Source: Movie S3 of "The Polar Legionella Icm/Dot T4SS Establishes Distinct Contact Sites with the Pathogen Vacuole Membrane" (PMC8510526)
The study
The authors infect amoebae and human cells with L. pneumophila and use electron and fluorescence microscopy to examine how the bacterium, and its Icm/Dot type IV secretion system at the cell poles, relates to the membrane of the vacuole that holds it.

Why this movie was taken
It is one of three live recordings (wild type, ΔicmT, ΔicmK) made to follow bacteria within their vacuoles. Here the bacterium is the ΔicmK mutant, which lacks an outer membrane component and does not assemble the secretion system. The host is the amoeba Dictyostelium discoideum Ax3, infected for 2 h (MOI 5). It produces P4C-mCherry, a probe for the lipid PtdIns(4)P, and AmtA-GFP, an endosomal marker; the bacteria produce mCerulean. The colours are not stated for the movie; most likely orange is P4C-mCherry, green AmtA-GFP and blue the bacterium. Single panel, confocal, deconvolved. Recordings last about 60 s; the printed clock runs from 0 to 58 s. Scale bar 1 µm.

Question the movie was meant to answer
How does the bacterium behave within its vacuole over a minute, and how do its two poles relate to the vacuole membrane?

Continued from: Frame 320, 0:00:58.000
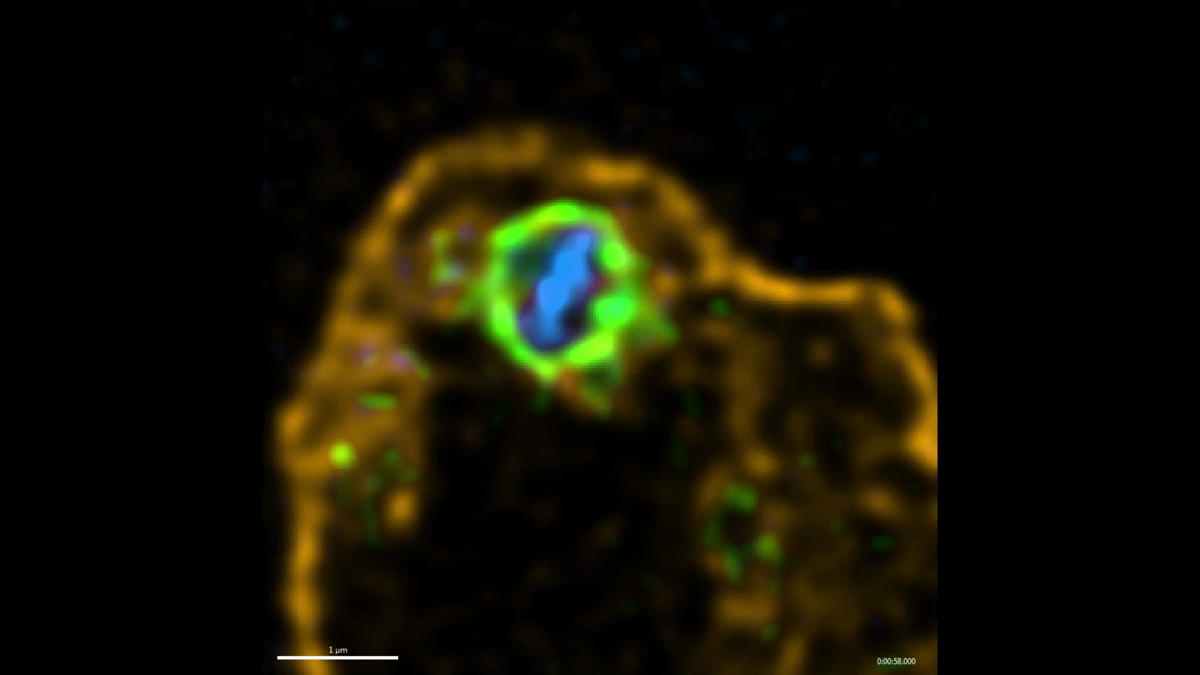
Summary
The *Dictyostelium* host keeps the ΔicmK *Legionella* in a closely fitting vacuole, about 1.4 µm across for a rod about 1.3 µm long, whose membrane stays rich in AmtA and mostly poor in P4C. The companion wild-type recording supports the assumed channels: its roomier vacuole, about 1.9 µm across, wears a continuous P4C ring and little AmtA, while the ΔicmT bacteria sit in AmtA rings like this one. Other work also finds AmtA on ΔicmT vacuoles (PMC12040241) and only transient PtdIns(4)P vesicles there (PMC6299486). The host moves the compartment in bursts: about 0.8 µm deeper at 5–6 s, 0.6 µm more by 7 s, then smaller steps. An AmtA-bearing neighbour, probably an endosome, lies against the vacuole from about 9 s, travels with it at 26–28 s and is lost from view by 35 s, without visible fusion. The rod spans the lumen at 0 s, changes slant at 13–17 s, appears nearly end-on at 29–31 s, lies lengthwise at 34–38 s, fades and slants differently by 43 s, then lies across the vacuole for much of 44–58 s.

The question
The movie answers partly. The ΔicmK bacterium probably turns within its vacuole. The best evidence is 13–17 s, when the rod turns about 50° while its line to the docked neighbour ends within about 10° of where it began, and 37–43 s, when the axis turns about 40° inside a sharp ring. The gaps at both ends at 18 and 57 s are weaker evidence: a rod nearly as long as its lumen shows them whenever it tilts, with its poles perhaps still at the wall out of plane. At least one visible end lies near the wall in most stills where the rod is readable, and both do at 0, 34–38, 52 and 58 s, so proximity does not require an assembled secretion system. Nor does turning set this mutant apart: in its one recording the wild-type rod also swings about 90° in the minute, usually with one end near the wall but at times, as at 41–43 s, with neither visibly there. One plane about every 1.1 s cannot separate tumbling from rolling or tilt, and resolution cannot establish contact. Losses of the rod at 19 and 51 s, and part of that at 41–42 s, probably reflect depth shifts.

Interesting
1. The vacuole and its neighbour move together at 26–28 s while their lumens stay separate. They may be tethered endosomal compartments, or joined out of plane. Confidence in joint movement is fairly high, in tethering moderate. Fast volumetric imaging, a fluid-phase dye in the neighbour and disruption of tethering factors would test this.

2. The vacuole moves at up to about 0.7 µm/s between pauses, yet ends the minute only about 0.55 µm from its start. In other work wild-type vacuoles averaged about 40 nm/s when sampled every 15 s, helped by a secreted Ran activator (PMC3777869); bursts here need no secretion system, and sparse sampling would hide them. Motors or cytoplasmic flow could drive them. Confidence in movement is high, in mechanism low. Labelled microtubules, inert particles and acute nocodazole treatment could distinguish them.

3. P4C overlaps the AmtA wall in small patches, often beside P4C-bearing vesicles (0, 24 s), and more broadly at 53–56 s. Some apparent vacuolar PtdIns(4)P may belong to neighbouring membranes, or mark brief contact or lipid delivery. Confidence in the overlap is moderate, in its origin low. Super-resolution imaging, correlative electron microscopy and a second PtdIns(4)P probe would locate the lipid.

4. A P4C-lined projection at the host's tip becomes a knobbed stalk by 24 s and a bead visibly separate from the membrane by 33 s, gone at 43 s. It could be a retracting filopodium or a shed membrane bead. Confidence in the visible gap is high, in true scission low; volumetric imaging would settle it.

